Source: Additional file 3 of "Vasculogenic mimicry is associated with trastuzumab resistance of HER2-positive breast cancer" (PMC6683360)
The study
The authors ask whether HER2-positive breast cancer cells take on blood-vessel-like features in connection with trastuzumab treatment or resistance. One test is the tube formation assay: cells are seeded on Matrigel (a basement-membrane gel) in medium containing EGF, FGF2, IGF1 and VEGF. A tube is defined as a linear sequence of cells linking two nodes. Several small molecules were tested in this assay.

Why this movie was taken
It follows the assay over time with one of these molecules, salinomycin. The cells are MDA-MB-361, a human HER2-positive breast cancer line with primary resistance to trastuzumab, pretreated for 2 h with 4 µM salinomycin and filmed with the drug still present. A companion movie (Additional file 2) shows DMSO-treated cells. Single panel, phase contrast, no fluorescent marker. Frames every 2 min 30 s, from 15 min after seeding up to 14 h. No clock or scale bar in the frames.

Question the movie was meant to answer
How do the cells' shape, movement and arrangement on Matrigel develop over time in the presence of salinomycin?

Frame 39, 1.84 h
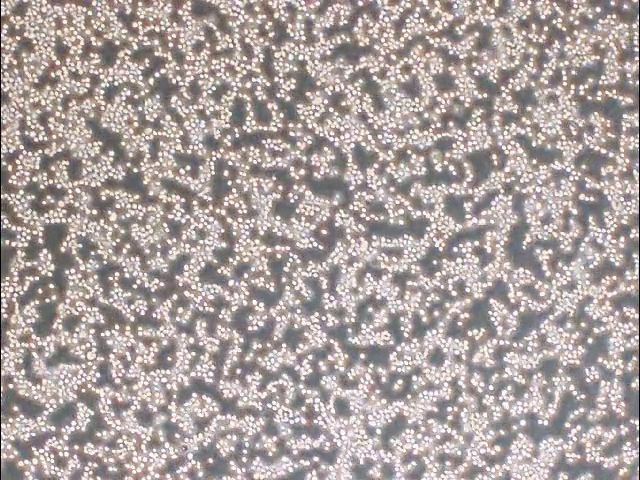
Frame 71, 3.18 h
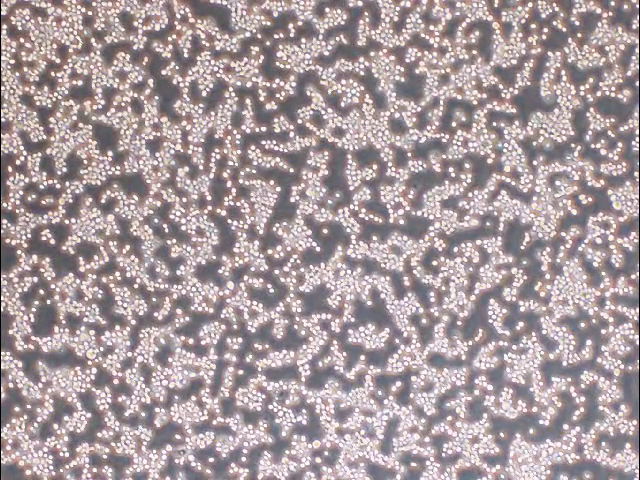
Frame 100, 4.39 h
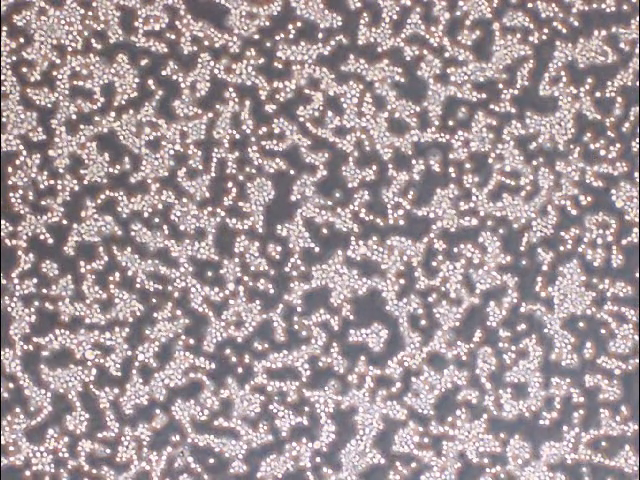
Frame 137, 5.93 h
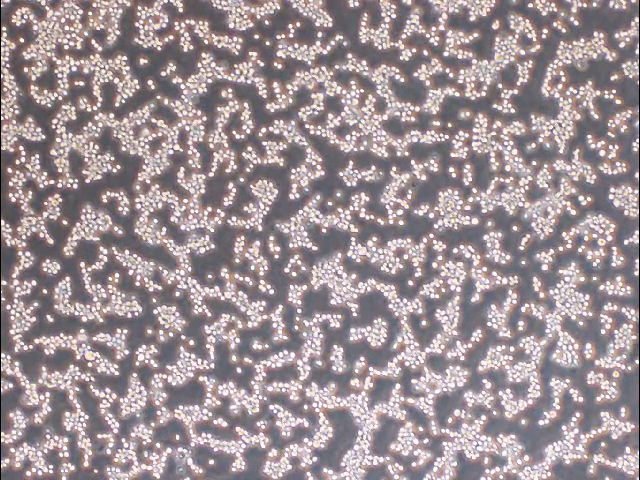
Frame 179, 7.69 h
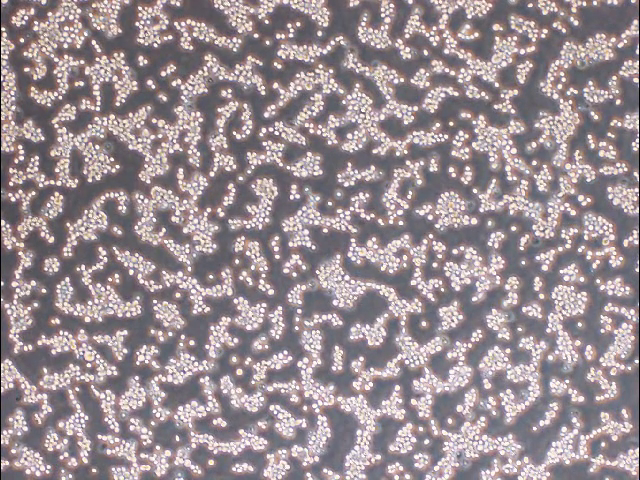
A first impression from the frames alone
Coarsening starts normally, then stalls as small islands. Seen: cells clump and open gel early, but from about 7.7 h most islands hold position. Per the notes, open gel levels off near 35% after about 10 h, while DMSO cells keep contracting to about 54%. The two conditions match until about 2 h. Inference: the first stage (settling and contact) may be insensitive to salinomycin, while later contraction and merging need something the drug weakens, such as energy supply, cortical tension or gel traction. The early match argues against a simple failure to adhere, but the control was seeded about 15% more densely.

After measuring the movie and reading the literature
Salinomycin slows gap opening from about 1.5 hours
In one filmed well of breast cancer cells on gel with salinomycin, gaps between cells opened about half as fast as in the one control well by 2 h and almost stopped by 10 h; whether the first hour is normal could not be resolved.

Cells seeded on a soft gel pull together and open bare gaps that merge into a network. The first reader said that salinomycin lets this start normally and later stalls it. There is only one filmed well per condition, no force or viability was measured, and the first hour cannot decide between the readings; those limits come first.

Seen at the end. Open gel rises from 6% to about 32-33% by 10 h with salinomycin and then hardly grows; in DMSO it reaches about 53%. In tiles of equal starting density, DMSO is more open in 17 of 17 pairs at 10 h. Hourly movement fades from about 1.1 to 0.2 pixels with the drug. The slowing is gradual, not a break at 7.7 h, and two focus-like steps blur the exact plateau.

Seen at the start. The whole-field curves cross at 1.1-1.6 h because DMSO was seeded 15% denser, so closeness there is not proof of equal behaviour. Matching by density, DMSO has opened more in 11 of 17 pairs at 1 h, 14 of 17 at 1.5 h and 16 of 17 at 2 h. Matching by initial gap area is less favourable to an early lag: 18 of 37 at 1 h and 21 of 37 at 1.25 h, then 28 of 37 at 2 h. The whole-field rate in the first hour is even slightly higher with salinomycin. So the conditions part by about 1.5 h, not 2 h, and a normal first hour remains possible. Density alone cannot explain the later gap; in another carcinoma line more cells slow the pattern.

Pattern spacing grows less with the drug (4-28% by region and filter, against 47-79%). But control regions of similar density began slightly wider, and gap lengths at equal open area are nearly the same, so a distinct merging defect is weakly supported.

Cause, untested here. Weakened contraction and motility fits best: the paper reports less F-actin, rounder cells and lower active Rho, with Rho-activator rescue, in SKBR3-TR and JIMT-1. Myosin or Rho-kinase inhibitors slow hole growth in A431 cells on Matrigel (PMC6834294). Toxicity may contribute; pale late cells were seen but not counted.

Already shown. Figure 7d prints both wells every 2 h and the text notes altered shape and motility. New is only the measured time course: a case of a known kind.

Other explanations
1. Two stages: drug-insensitive settling, then a sensitive contraction stage (first reader). For: no consistent difference up to 1.25 h (16/37, 18/37, 21/37 opening-matched pairs); settling need not use contraction. Against: density-matched tiles hint at a lag at 0.58 h (12/17, CI 0.0009 to 0.011) and are clear at 1.25 h; a '2 h' match is excluded by both matchings at 1.5-1.75 h. Compatible with the main cause; about 0.3 if the first stage is about 1 h or less, under 0.05 if 2 h.
2. Lower seeding density alone. For: salinomycin is 13% sparser, and sparse cultures below percolation form isolated clusters (PMC6834294). Against: density-matched tiles differ in 17/17 pairs at 10 h, and higher density slows hole growth in A431. About 0.05.
3. Focus or gel-height artefact. For: two steps lower the open area by about 0.015. Against: the difference is about 0.26. Affects only the exact plateau. Under 0.02.
4. Toxicity, energy or ion loss upstream of, or added to, force loss. For: pale cells around islands late, ionophore and iron toxicity discussed by the authors. Against: slowing precedes the visible pale cells, which I did not count; no viability or ATP data. About 0.35 as a contributor, not exclusive of the main explanation.

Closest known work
Nearest: PMC6834294 (opened): A431 carcinoma cells on Matrigel; time-resolved hole expansion, slowed dose-dependently by blebbistatin or Y27632, leaving small holes; rate depends on density. Differs: cell line and direct myosin/ROCK inhibitors. Left as new: only the time course for salinomycin in MDA-MB-361, one well.
PMC6683360 (source, opened): same cells and drug, endpoint inhibition and Rho mechanism; no kinetics.
PMC8508824 (opened): iPA lowers RhoA activity and blocks Matrigel tubes in glioblastoma cells; Y27632 also blocks; 18 h endpoint.
PMC6327038 (opened): actin, myosin and ROCK inhibitors stop endothelial networks on fibrous matrices.
PMC12074657 (opened): time-resolved endothelial lacunae, early contact then remodelling stages; no salinomycin found in the passages read.
PMC4625643 (abstract opening only): incarvine C, ROCK and vasculogenic mimicry in liver cancer.

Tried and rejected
My earlier claim that spacing separates the conditions at 1.2 h: withdrawn, because density-similar regions already differ at the first frame. My earlier equal-area spacing claim: weakened by the same control and by chord length. My reading that drug cells lag nearly from the start: narrowed to about 1.5 h after opening-matched tiles gave no difference up to 1.25 h. Linked-peak island counts: depend on link radius and on peaks lost in packed clusters, not used. Peak counts after the first frame: fall with packing, not cell loss alone. One-frame displacement: at noise floor; 1 h displacement at the first frame (about 5 px) reflects failed matching. First displacement script failed on an argument. Pale cells: seen, not counted. Searches on salinomycin with Rho/migration gave no closer paper.

